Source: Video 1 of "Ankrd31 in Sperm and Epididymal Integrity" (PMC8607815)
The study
The authors delete exon 4 of the mouse Ankrd31 gene with CRISPR/Cas9 and compare the testis, sperm and epididymis of wild-type and Ankrd31–/– males.

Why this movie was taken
It is part of the sperm motility analysis. Sperm from the cauda epididymis were allowed to swim for 10 min at 37°C in 1 ml of M2 medium, then recorded with a Hamilton Thorne computer-assisted sperm analyser. The caption covers both wild-type and Ankrd31–/– mice, and no genotype is printed in the frames; the file order suggests wild type, but this is not certain. It is a single panel. Sperm appear bright on a dark background, without a fluorescent marker being mentioned. The blue rectangle, red dots and magenta, cyan, green and white lines are overlays from the software; the paper does not explain the colour code. Frame interval and scale are not given.

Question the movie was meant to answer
How many of the sperm in the field move, and what kind of paths do they follow?

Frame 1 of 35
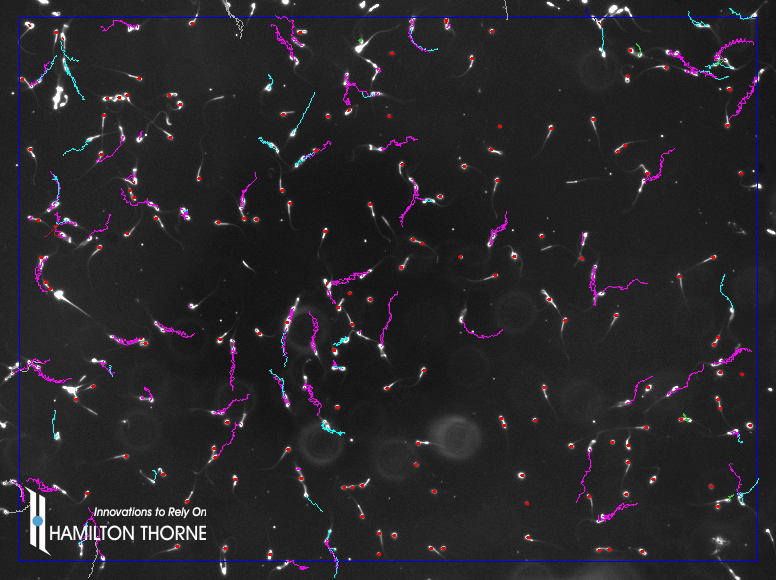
These are mature mouse sperm from the cauda epididymis, where they are stored nearly quiescent until dilution into medium activates them. Each has a compact head carrying the DNA, a mitochondria-packed midpiece and a long flagellum. Dynein motors, burning ATP from glycolysis and mitochondrial respiration, slide the axonemal microtubules to bend the tail, and bicarbonate and calcium raise cAMP and tune the beat. Sperm gain the capacity to swim while passing through the epididymis, so motility tests both how the cell was built in the testis and how it matured afterwards. That is why it is informative for Ankrd31 loss, although this field's genotype is uncertain.

The population is mixed. Many heads carry only a dot and no path, probably the analyser's mark for non-moving cells, and many of these have straight or gently curved tails. Dozens of others have paths, mostly short, jagged and fairly directed, with a few arcs and some tight tangles. The fine zigzag fits a head swinging side to side with each tail beat, as in activated rather than clearly hyperactivated swimming. A few sperm lie clumped, which could hinder swimming. Because the paths are already drawn in this first frame, they probably summarise the whole recording; actual movement must be judged from later frames.

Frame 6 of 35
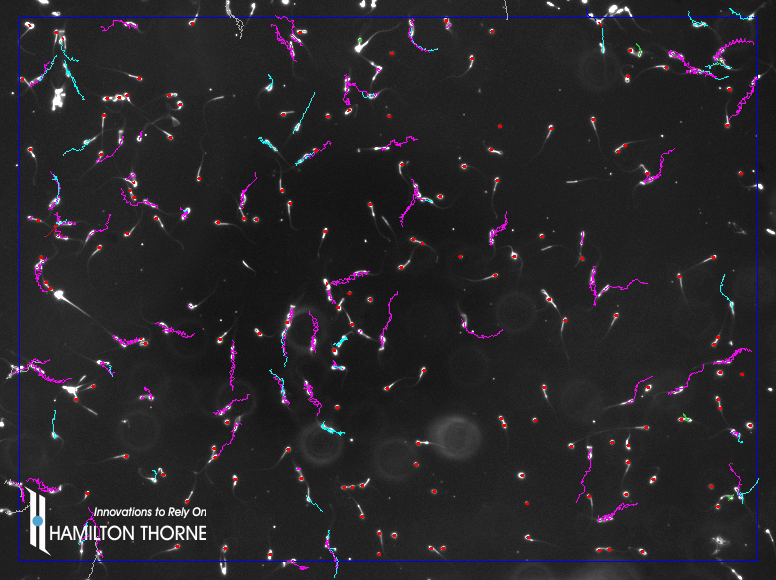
The motile sperm are driving themselves forward with beating tails, while a large neighbouring group stays inactive. Several heads advance by roughly one or two head lengths along their drawn paths, including the sperm on the long vertical path near the centre. Dotted cells around them stay put, so flow is not carrying the population; propulsion must come from flagellar bending. The paths do not grow and often extend ahead of the heads, supporting the idea that they cover the whole recording.

Most dotted sperm also keep the same tail shape, suggesting that their axonemes are not bending, rather than beating against a stuck head. Low ATP, failed activation or cell death could each explain this.

Beating does not guarantee progress. Near the row of three dotted cells, an untracked bright segment at the end of a long filament swings about its base, crossing the tail of a still, dotted sperm. It looks thin and hooked where the swing pauses and like a dim fan where it moves fast, because the exposure smears it; its total brightness barely changes. The beat gives almost no travel in these frames, probably because the cell is held by its neighbours or the glass.

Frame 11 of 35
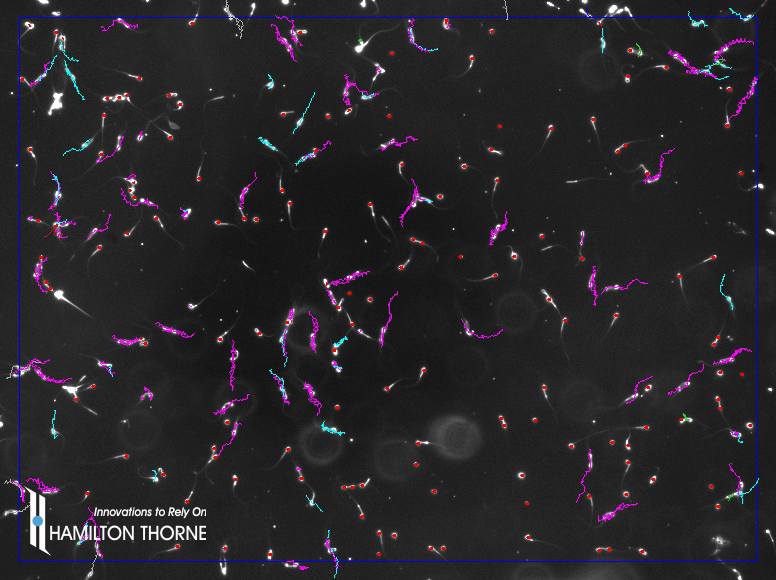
The active sperm keep swimming without recruiting the inactive ones: dotted cells hold their positions and tail shapes, and none visibly starts to move. The sperm on the narrow, nearly straight path above centre gains about one head length, much as it did over the previous five frames, so its axoneme delivers steady thrust. The cell on the compact tangle left of centre instead changes its outline yet stays put. Flagellar work therefore turns into travel with very different efficiency, probably depending on beat symmetry, head rotation or attachment to the glass.

The untracked segment near the row of three dotted cells still swings from side to side, thin and hooked at the turning points and fan-shaped in between. A fan that widens away from a hinge fits a bending sperm better than a flat head rolling between edge and face. Whether the swinging part is the head end or the far end of a tail is unclear, because filaments of neighbouring sperm cross here.

Several dots show no resolvable tail, so dot number alone may overcount immotile sperm.

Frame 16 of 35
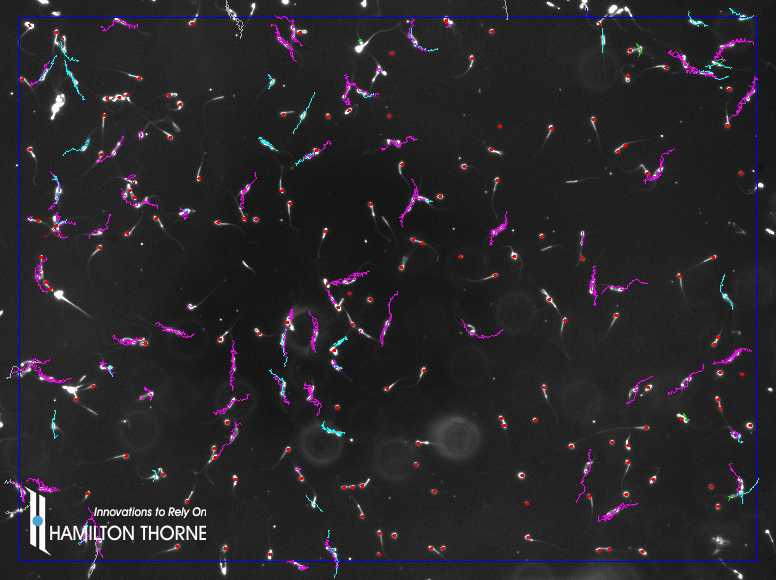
The motile sperm continue to make headway, while the inactive group again gains no visible recruits. The sperm on the narrow, nearly straight path above centre moves another head length or so, the same gain as in the earlier intervals, so its beat is steady. By contrast, the cell on the compact tangle repeatedly swings and changes outline within the same small area, a poor conversion of beating into travel.

The untracked segment near the three dotted cells keeps sweeping, returning to its hooked shape about every three or four frames. That is close to the sampling limit, and without a frame interval the true beat rate cannot be read from this movie.

The bright clump beside that row reshapes repeatedly and also creeps forward. Its leading end has moved about one and a half head lengths since the start, with two or more thin tails trailing behind. Probably several attached sperm are still beating and push the group along more slowly than a free swimmer. It carries no path, so some flagellar activity escapes the motile count.

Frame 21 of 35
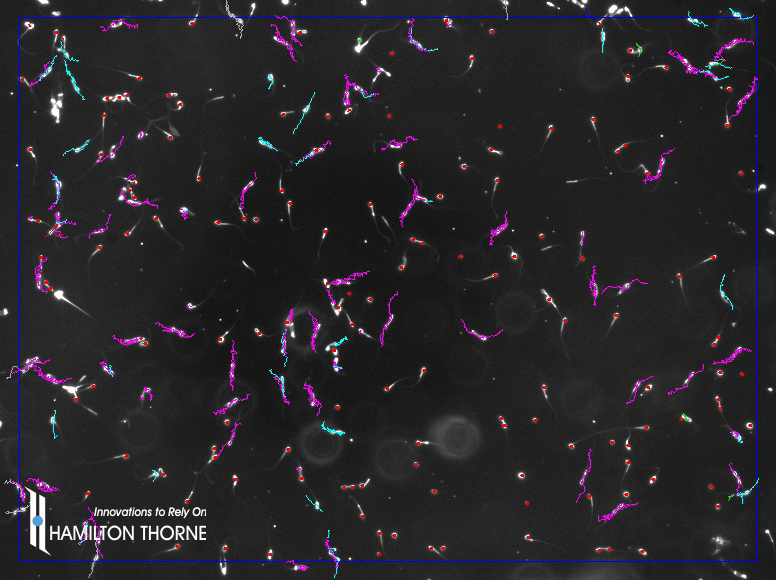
The swimmers keep turning flagellar beating into forward travel, and the non-motile group still gains no visible recruits. The sperm on the jagged sideways path right of centre moves about one head length further from the neighbouring vertical path. The cell on the nearly straight path above centre gains about as much. The jagged course fits a head that yaws with each tail stroke, so the distance the head covers exceeds its net progress; mouse sperm swim at low Reynolds number, where there is no coasting and thrust must be renewed by every beat.

A swimmer at the left border of the large blurred ring has just passed the stationary dotted head that ends its drawn path, and now moves on inside the ring without any path. The dotted cell does not hold it, nor is it carried along. The analyser probably lost the swimmer when the two heads overlapped.

The cell on the compact tangle still works in place, the segment near the three dotted cells is still sweeping, and the clump beside them keeps creeping.

A few tailed or rod-like cells without dots or obvious paths, including one left of centre, keep their position and shape. The analyser therefore probably misses some inactive sperm as well as some active ones, so marks alone give only an approximate motile fraction.

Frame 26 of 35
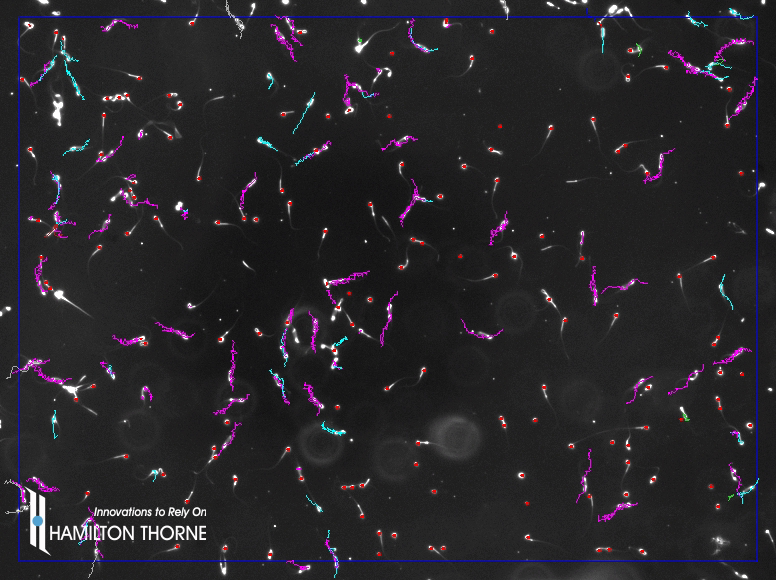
The swimmers keep converting flagellar bends into forward steps, and the inactive cells still show no recruits. The sperm on the nearly straight path above centre and the one on the jagged sideways path right of centre both gain roughly another head length, in the same directions as before. Such persistence suggests that left and right bends largely average out over successive beats.

The cell on the compact tangle left of centre shows a new result: while changing outline, it edges to the border of its drawn path and mostly beyond it. It is therefore not completely fixed in place; a weak or asymmetric beat, or a loose attachment, could explain this slow shift. Its faint tail has also swung to another side of the body, so the cell has turned.

The club-shaped swimmer that passed the dotted head at the large blurred ring advances about one head length across the ring, bending from side to side as it goes. It travels about as far as sperm with drawn paths, although none marks it here. A path therefore spans the recording only when the analyser can keep hold of the cell; near other heads it can stop early.

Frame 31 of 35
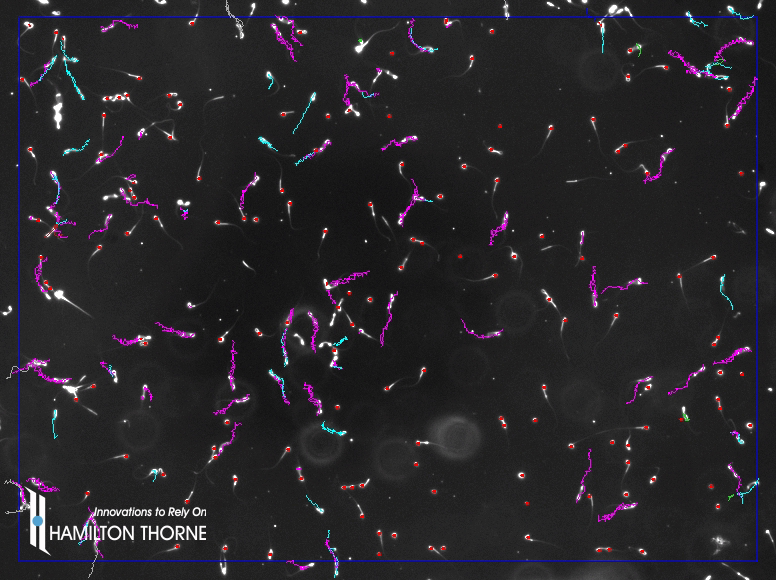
The swimmers hold their headings as each flagellar beat adds a step, and none of the clearly dotted cells visibly starts to travel. The sperm on the jagged sideways path right of centre advances about one head length and is now close to the path's end. The cells on the vertical path left of centre and the slanted path above it also near their ends. With few frames left, this again favours paths covering the whole recording for swimmers that meet no other cell.

The cell on the compact tangle has now left it: two bright lobes joined by a narrow bridge lie wholly outside the drawn path, still changing shape. One sharply bent sperm, or two joined cells pulling against each other, could produce this. Either way the beat now gives a little net travel that the path does not record.

The club-shaped sperm inside the blurred ring keeps swimming and moves most of a head length further. Other club-shaped sperm beyond dotted heads to the right of the ring and among the dotted cells left of centre also travel without a path. The missing paths reflect crowding, not failed motors, so the motile group is not captured completely by the marks.

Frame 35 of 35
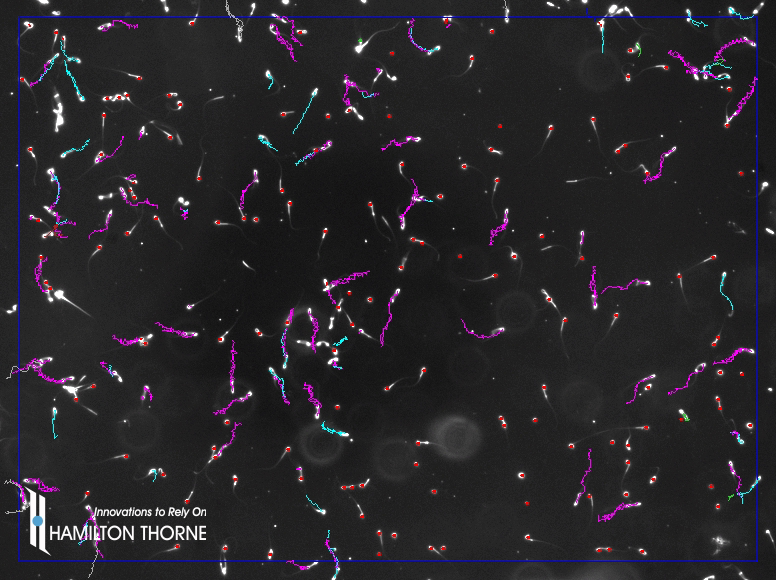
The swimmers sustain their beat to the end of the recording, each gaining about another head length or a little less. The sperm on the jagged sideways path right of centre and the one on the vertical path left of centre now sit at the ends of their paths, strong support for paths covering the whole recording when tracking is unbroken. No dotted cell begins to travel.

The dotted sperm just beyond the row of three keeps a steady head and tail. The sweeping segment beside it has shifted by a few head lengths since the start and now swings across and past that head, so the changing outline there belongs to the neighbour. This dot still marks a quiet cell. The clump beside the row has crept about three head lengths in all.

Overall, dots outnumber paths, and most paths are short, fairly directed zigzags. M2 is a HEPES-buffered, non-capacitating medium (PMC10879342). Bicarbonate normally raises cAMP through soluble adenylyl cyclase, speeds the beat and drives capacitation (PMC4298566), so its limited supply here probably helps explain the lack of clear hyperactivation. One field without a confirmed genotype cannot show an effect of Ankrd31 loss.

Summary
Mouse sperm swim by using ATP-powered dynein to bend the flagellum. At their small scale there is no coasting, so every step needs a new bend. By frame 1 these cauda sperm had already split into swimmers and a larger group without net progress. From frames 1 to 35 the swimmers held their headings, gaining about one head length every five frames. One followed a narrow, nearly straight path above centre, while another zigzagged sideways right of centre, each moving from one end of its drawn path to the other. Neighbours travelled in different directions past stationary cells, so the flagellum, not flow, drove them. The paths therefore cover the whole recording for swimmers that meet no other cell.

Crowding breaks that rule. A club-shaped sperm reached a stationary dotted head at the edge of the blurred ring, passed it and swam on across the ring with no path; several others did the same elsewhere. A clump near the row of three dotted cells crept about three head lengths with its tails trailing, and the two-lobed cell on the compact tangle left its path after frame 26. No dotted cell visibly began to travel. If the analyser ran at a typical 60 frames per second, the movie lasts about 0.6 s, too short to judge later activation.

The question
The movie answers it partly. About 140 dots accompany roughly 70–85 paths, so rather more than one third of the marked cells progress. Overlap, tailless dots, broken paths and unmarked cells make this approximate. Frame 1 shows the marks; comparing frames 1, 11, 21 and 35 confirms travel by followed swimmers. Most paths are fairly directed zigzags; some are nearly straight or arced, and a few are compact tangles. The sweeping segment shows that "progressing" is narrower than "beating", while the clump and the club-shaped sperm show that some progress goes unmarked. Speeds cannot be measured and hyperactivation cannot be firmly excluded. The paper's companion movie shows a field with nearly 90 dots and only about three clear paths, a striking contrast. Neither field prints its genotype, however, so the pair cannot by itself show an Ankrd31 effect.

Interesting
First, some sperm beat or flex with little progress, such as the sweeping segment near the row of three dotted cells and, until about frame 21, the cell on the compact tangle. Tethering, entanglement or a faulty waveform could explain this. I am confident of the movement, not its cause. High-speed imaging on adhesive and non-adhesive surfaces, with a viability dye, would separate these.

Second, many dotted cells keep straight or gently curved tails throughout, even when a swimmer brushes past. They could be dead, short of ATP or unactivated; the stillness is clear at this resolution, the cause unknown. Viability staining and ATP assays, followed by a permeable cAMP analogue or bicarbonate, would test whether they can be rescued.

Third, swimmers in the same medium draw narrow straight, wide zigzag or arced paths. This could reflect differences in beat symmetry, rolling or calcium, perhaps from uneven epididymal maturation. The path differences are clear; the mechanism is a guess. Tracking single flagella with calcium imaging, and comparing caput, corpus and cauda sperm, would test it.

